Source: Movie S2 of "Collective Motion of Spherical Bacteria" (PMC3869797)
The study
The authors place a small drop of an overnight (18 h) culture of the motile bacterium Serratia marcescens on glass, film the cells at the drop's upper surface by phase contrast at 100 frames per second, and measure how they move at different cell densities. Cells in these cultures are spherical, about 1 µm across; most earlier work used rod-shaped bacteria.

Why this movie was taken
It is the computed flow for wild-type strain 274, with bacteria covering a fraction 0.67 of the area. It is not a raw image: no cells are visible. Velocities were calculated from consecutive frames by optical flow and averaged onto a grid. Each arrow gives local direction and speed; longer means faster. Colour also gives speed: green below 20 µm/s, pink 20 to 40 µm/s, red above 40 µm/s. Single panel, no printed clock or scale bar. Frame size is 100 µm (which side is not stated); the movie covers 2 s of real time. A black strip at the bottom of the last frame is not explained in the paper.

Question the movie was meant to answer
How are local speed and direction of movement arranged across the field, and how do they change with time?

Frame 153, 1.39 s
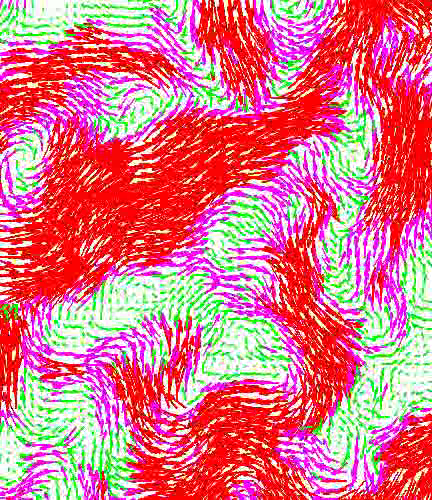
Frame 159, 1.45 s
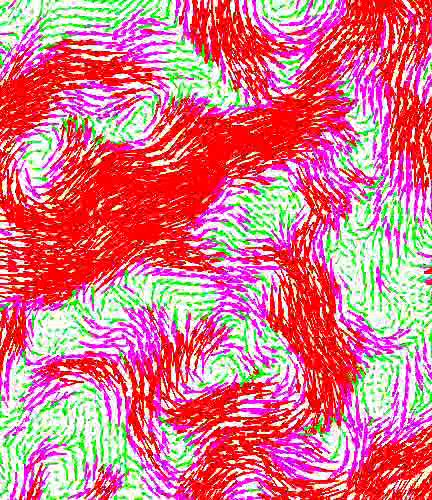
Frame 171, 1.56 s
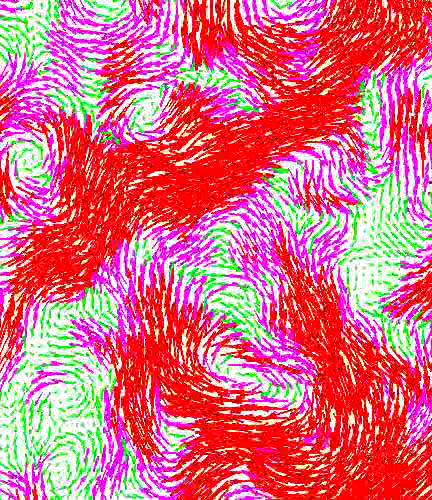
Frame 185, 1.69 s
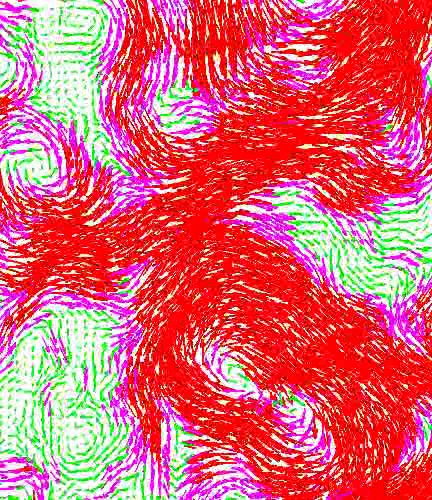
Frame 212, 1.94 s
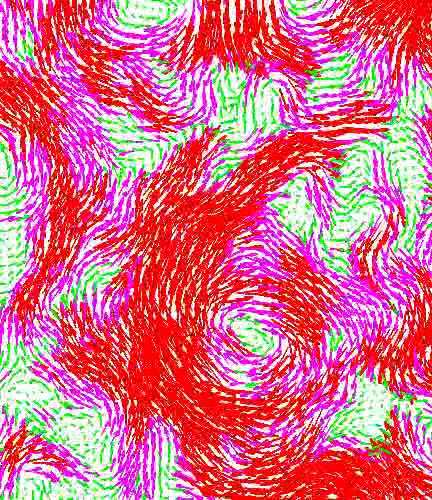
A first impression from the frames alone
Two slow centres inside one rim become one: possible merger of like-turning vortices. Seen: the vortex core stretches by 1.54 s. At 1.65 to 1.71 s two separate slow spots, roughly 15 µm apart, lie inside one fast rim. By 1.77 s a single round core remains, inside a larger and more regular ring. The notes call the second spot only a slow pocket. Inference: it may be a second core turning in the same sense, so that two vortices join into a bigger one. Established: in ordinary fluids like-signed vortices merge through inertia, which is negligible here, so a merger would have to be driven by the swimmers realigning. Alternative: the second spot is a stagnation region where the rim meets the right-hand strand.

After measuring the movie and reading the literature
Two-lobed bacterial whirl loses one slow spot
In one event in one recording of crowded swimming bacteria, a whirl showed two slow spots turning the same way, and within about a tenth of a second one spot sped up and disappeared, without clear evidence that two whirls had fused.

What could not be tested comes first: this is one event in one recording, speeds were read from arrow colours, and no contour moving with the second lobe was followed. Where its rotation went is unknown.

The first reader saw two slow spots inside one rim become one and suggested a merger of two like-turning whirls. The picture is confirmed, and so is the shared sense of rotation. A merger is not shown.

I recovered the flow from the arrows in all 136 distinct fields (9, 10). Movie S3, the authors' vorticity map, is the same recording: aligned, it agrees one-to-one in time (about 0.67, against at most 0.07 for mirrored or rotated versions; 14, 16). It is a second rendering, not an independent repeat.

At frames 176-189 both spots turn counter-clockwise, and rotation exceeds strain at the second spot in 9 of 9 fields (17). The proposed refutation, a stagnation point or opposite rotation, therefore fails. Speed midway between the spots rose from 15 to 44 µm/s, after which the second spot sped up and stopped being slow, within about 0.1 s (17).

The simplest reading is one elongated whirl with two lobes. One closed centre was found in 18 of 18 sampled fields at 4 and 6 px smoothing (16), and the directions have the form of one long core in 6 of 6 fields at frames 165-173 (20). After the split the S3 peaks part, from 12 to 17 µm (20).

Several measurements go the other way. In 10 of 13 fields at frames 175-194 the second lobe carries its own defect pair (20). A synthetic second vortex of 0.7 strength would lack a closed centre too (18), so two unequal vortices are not excluded. The S3 peaks first approached, from 19 to 12 µm (20). Spacing of the slow spots does not grow (17). The second lobe's weakening is modest: its S3 peak falls from 0.78 to 0.63, and the larger fall in a fixed circle includes drift (19, 20). Circulation of the whole whirl rose, by about a fifth in the inner circle as the spot faded (19). My vorticity is several times the paper's scale, so absolute values are uncalibrated.

Repetition is open. S2 holds one long-lived case, with four shorter pairs; S1 gives 13 short pairs whose fate was not followed, using a detector not tested on a planted event (28).

The paper describes whirls about 20 µm across lasting about 0.15 s, but no single-whirl event (24, 25, 31; Figs 2 and 3: 29, 30). Losing a lobe in about 0.1 s fits such short-lived whirls (inference). The nearest other paper opened, PMC11929451, concerns confined wells (39). What is left as new is a description of this one event.

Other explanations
Merger or partial absorption, two unequal like-turning vortices ending as one: about 22%. For: same sign; peaks approach 19 to 12 µm before fr 173; tip retracts; inner circulation rises by about a fifth (2651 to 3134) as the spot fades; outer circulation almost doubles over fr 157-196. Against: peaks part afterwards; no second closed centre resolved; no mutual orbit seen (orbit was not separately measured); the circulation rise began before the spot faded and does not trace to the lobe.
Two unequal like-turning vortices that simply part: about 10%. For: final parting of S3 peaks, persistent S2 rotation at lobe 2. Against: one ridge, one resolved centre.
Strain-dominated stagnation point: about 5%. Against: spot 2 Okubo-Weiss negative in 9 of 9 fields and high vorticity.
Display or optical-flow artefact: about 3%. Repeats do not explain it; S3 agrees but shares the flow computation.

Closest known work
Nearest opened: PMC3869797 (source, opened): same recording; short-lived whirls of about 20 µm. It has no single-whirl event, so what is left is the description of this 1 event.
PMC11929451 (opened, passages only): bacterial turbulence in wells; vortex reversals and four-vortex pulsations, typical vortices 40-50 µm. Confined, not a free monolayer of spheres; my keyword passages showed no merging or co-rotating lobes.
PMC7031327 (abstract only): ocean like-signed mergers, an inertial system.
PMC5601458, PMC4742889 (abstracts only): vortex sizes and ordering in active matter, not single co-rotating lobes.
PMC3437854: not available (38). Six searches (26, 27, 34-37) mostly returned other fields, so absence from print is not established.

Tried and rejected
Unaligned S2-S3 comparison gave only 0.2-0.36 (11); fixed by a 1.19x horizontal stretch (13, 14). Loop-index counts (18) were noisy: near zero +1 loops at spot 2, up to 0.10 at fr 186, but also zero for the main core at fr 170 and 186, so not relied on. Strict S2 census (21) found one group of 4 or more, this event; the looser one (28) found more pairs, so 'unique' was dropped. Earlier wording that the lobes never approach and that the second lobe lost nine-tenths of its circulation was dropped as too strong. A check failed (no cv2), a check failed, a check stopped after the fit.

